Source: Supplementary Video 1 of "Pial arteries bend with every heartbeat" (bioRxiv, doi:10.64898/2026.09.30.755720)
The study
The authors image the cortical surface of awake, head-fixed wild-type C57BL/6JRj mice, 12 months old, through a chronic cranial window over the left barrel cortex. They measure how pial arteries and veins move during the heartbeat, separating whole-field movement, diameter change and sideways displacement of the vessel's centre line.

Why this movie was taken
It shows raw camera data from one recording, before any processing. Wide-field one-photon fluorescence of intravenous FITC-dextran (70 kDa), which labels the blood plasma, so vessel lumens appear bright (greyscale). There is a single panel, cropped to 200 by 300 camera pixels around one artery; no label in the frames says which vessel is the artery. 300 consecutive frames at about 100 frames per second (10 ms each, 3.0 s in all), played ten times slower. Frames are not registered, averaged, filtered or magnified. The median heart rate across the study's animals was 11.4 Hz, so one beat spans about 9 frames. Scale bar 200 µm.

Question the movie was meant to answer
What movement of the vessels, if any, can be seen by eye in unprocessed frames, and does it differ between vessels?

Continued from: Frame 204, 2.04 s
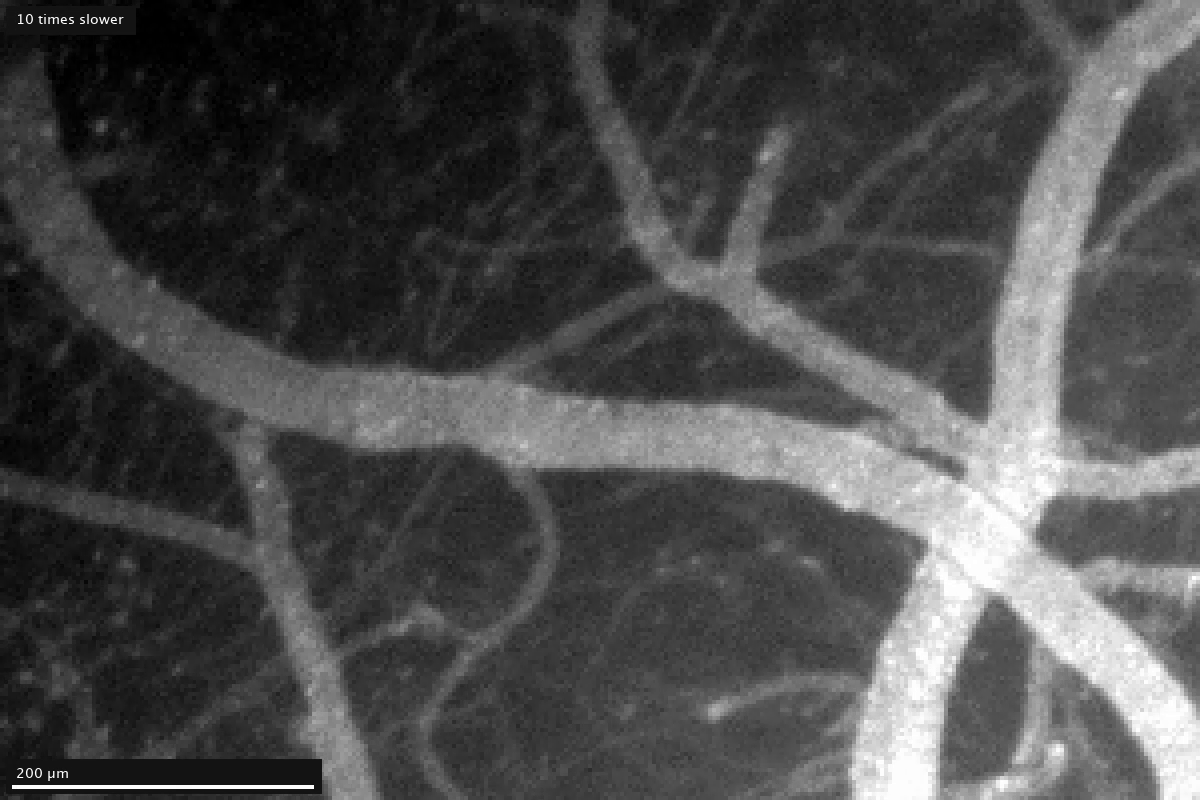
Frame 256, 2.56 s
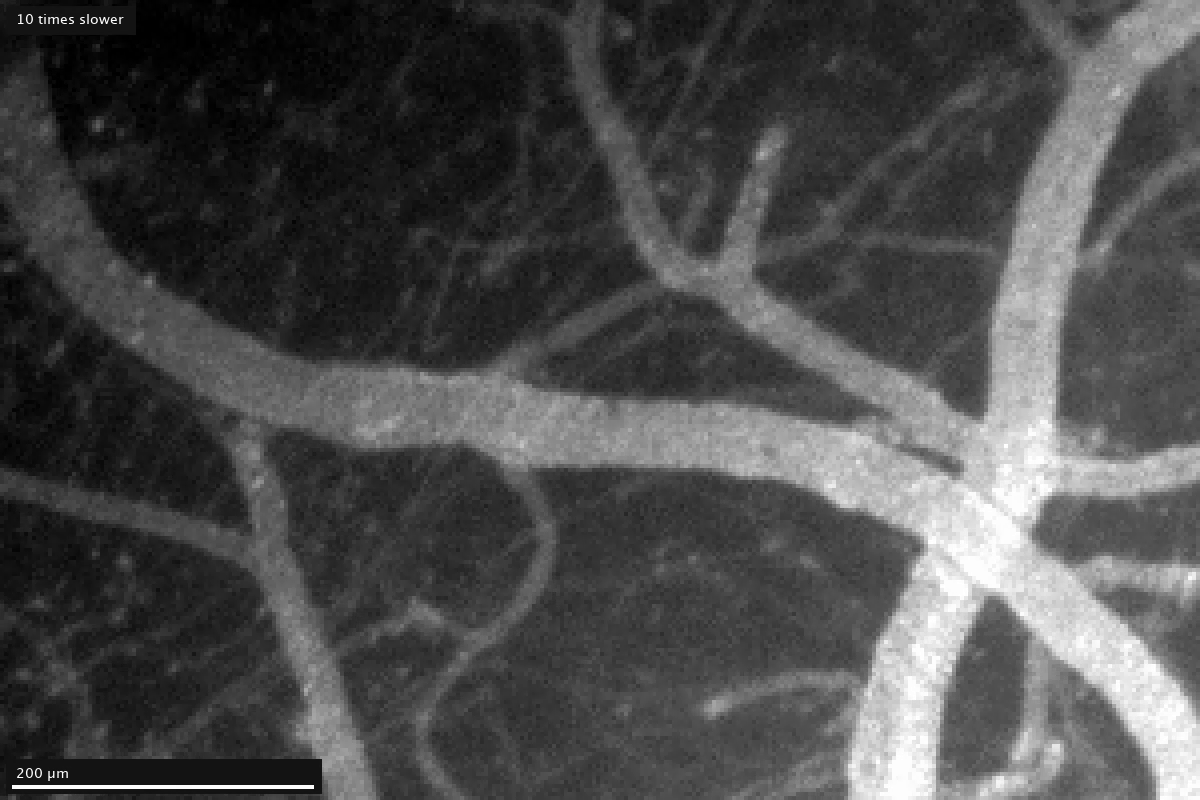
The whole-field shaking dies away, while the probable artery keeps its own heartbeat sway. The common swings shrink irregularly and reach their earlier low level by about 2.4 s, as expected of a mount settling after a jolt or of an animal coming to rest. Six beats pass at about 11.5-12 Hz, faster than the 10.3 Hz before the shaking, so the heart rate has risen with it. Arousal could produce both, but behaviour is not recorded here.

Over the latest beat the artery's far bend recoils by about 2 µm, while the probable vein stays within about 0.3 µm. The dark gap beside the artery, thinner at 2.04 s, is open again, consistent with blur during the shaking.

A fifth bright strand travels down the fine vessel beside the vein at about 1 mm/s, from 2.50 s, and reaches the upper side branch by 2.56 s. The speed suits a superficial capillary, whose median is 1.4 mm/s in mouse cortex [PMC9191662]. Earlier strands in this vessel crossed the branch and continued, so its direction does not show drainage into the vein. Another strand moves the same way in a fine vessel farther from the trunk.

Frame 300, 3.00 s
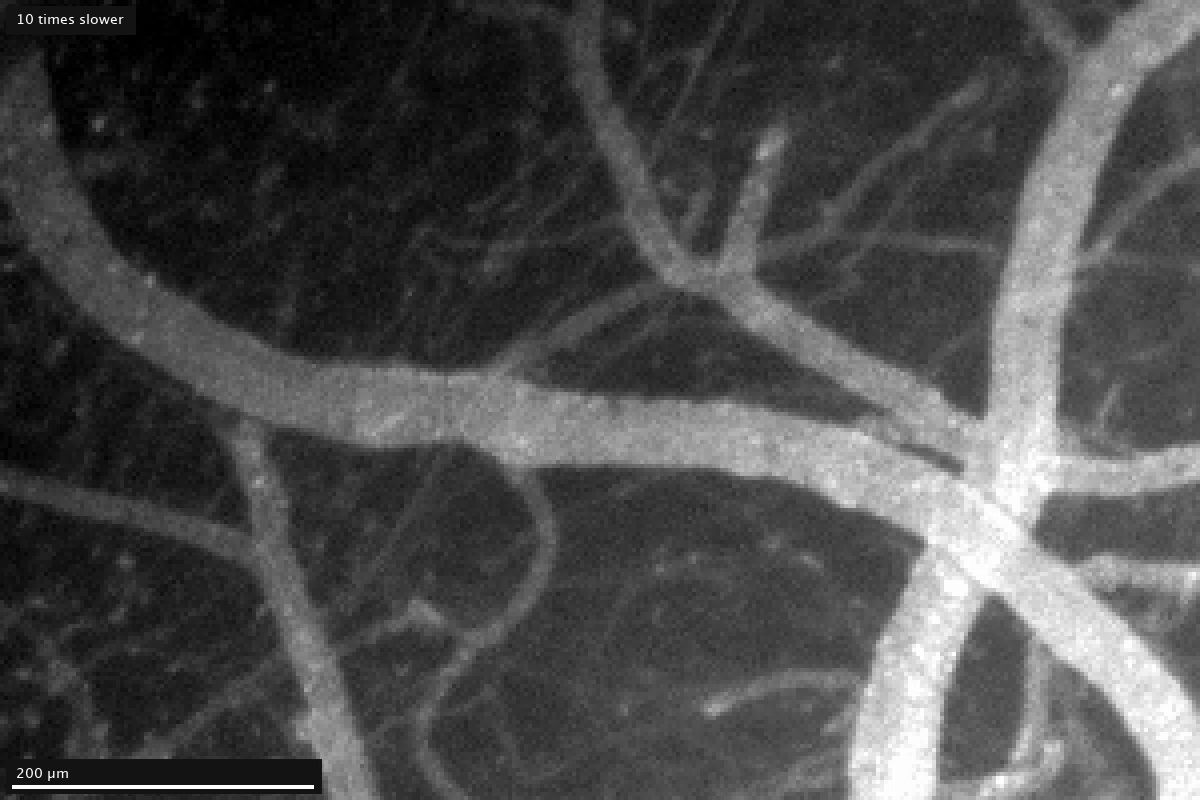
The probable artery ends as it began, swaying with each heartbeat about an unchanged mean course and calibre. Five more beats pass at about 11.5 Hz. In the last one the far bend recoils by about 1.9 µm until 2.98 s and then starts outward again, while the probable vein stays within about 0.4 µm. About 33 beats have passed in all, and the far bend answers every one, even through the shaking. The contrast between artery and vein is therefore repeated, although each swing is close to the limit of what the eye can catch.

Blood in the fine vessel beside the vein carries the strand seen near 2.5 s onward. It crosses the upper side branch at about 2.58 s, passes across the artery at about 2.65-2.70 s and continues beyond it, again at about 1 mm/s. The fine vessel thus crosses both larger vessels and probably runs in a different layer. A sixth strand enters at about 2.95 s and advances roughly 30 µm in 30 ms. Recurrent plasma-rich stretches with the same direction and similar speed suggest steady flow with uneven red-cell spacing.

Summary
The pial artery bends sideways with each heartbeat, while the neighbouring vein hardly moves. FITC-dextran marks the plasma and shows no obvious leak. Through all 33 or so beats the artery's far bend swings about 2-3 µm relative to the tissue, with a fast outward push and a slower return. The bend near the crossing swings about 1.5-2 µm in step, also toward its convex side, and the straighter stretch between them stays nearly still. The lumen's width changes by at most about 0.5 µm with the beat, and the vein follows it by less than 0.2 µm. Neither trunk shows sustained dilation, constriction or drift.

From about 1.74 to 2.4 s the whole field also shakes at about 22 Hz, up to 6 µm peak to peak, carrying artery, vein and tissue together. The heartbeat rises from about 10.3 Hz just before to about 11.7 Hz after the shaking begins.

In a fine vessel beside the vein, six bright strands pass in one direction at about 0.8-1 mm/s, probably plasma-rich stretches between red cells.

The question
Yes, movement can be seen, and it differs between vessels. The most conspicuous movement is the brief shaking, which is shared by everything in view and is not cardiac. The cardiac movement is smaller, near the camera's sampling limit, and is easiest to see along the edges of the artery's far bend when every frame is compared. The crossing and the vein, where a viewer naturally looks, show little. Smaller common vibration, mostly at 15-20 Hz, runs through the rest of the movie and partly hides it.

Both arterial edges move the same way, so displacement outweighs dilation. The beat-locked sway also supports calling this trunk the artery. No ECG accompanies the movie, so the heart rate is inferred from the sway, and movement in depth is not measured.

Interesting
1. The two arterial bends curve in opposite senses, lie about half a millimetre apart, and push toward their convex sides together, with an almost still stretch between. Pressure and flow momentum loading loosely tethered bends could do this. I am confident of the pattern and moderately confident of the cause. Mapping longer arteries at different blood pressures would test it. The sway could also stir the fluid around the artery.

2. The beats quicken by about a tenth as the shaking starts. A twitch or startle could explain both; brief whisking in mice comes with whole-body twitches [PMC13326863], and heart rate rises with exercise, stress and sensory stimulation [PMC8802326]. Confidence is high for the timing and low for the cause, from one episode. ECG and body video would test it.

3. The fine vessel carrying the strands crosses the vein's side branch and the artery without joining either. A second, straighter one, carrying strands at about 3 mm/s, crosses the artery where the linking branch meets it, and brightens there near 0.55 s as a strand passes. They may be meningeal vessels above the pial ones. Confidence is high for the crossings and low for depth, which two-photon stacks would show.

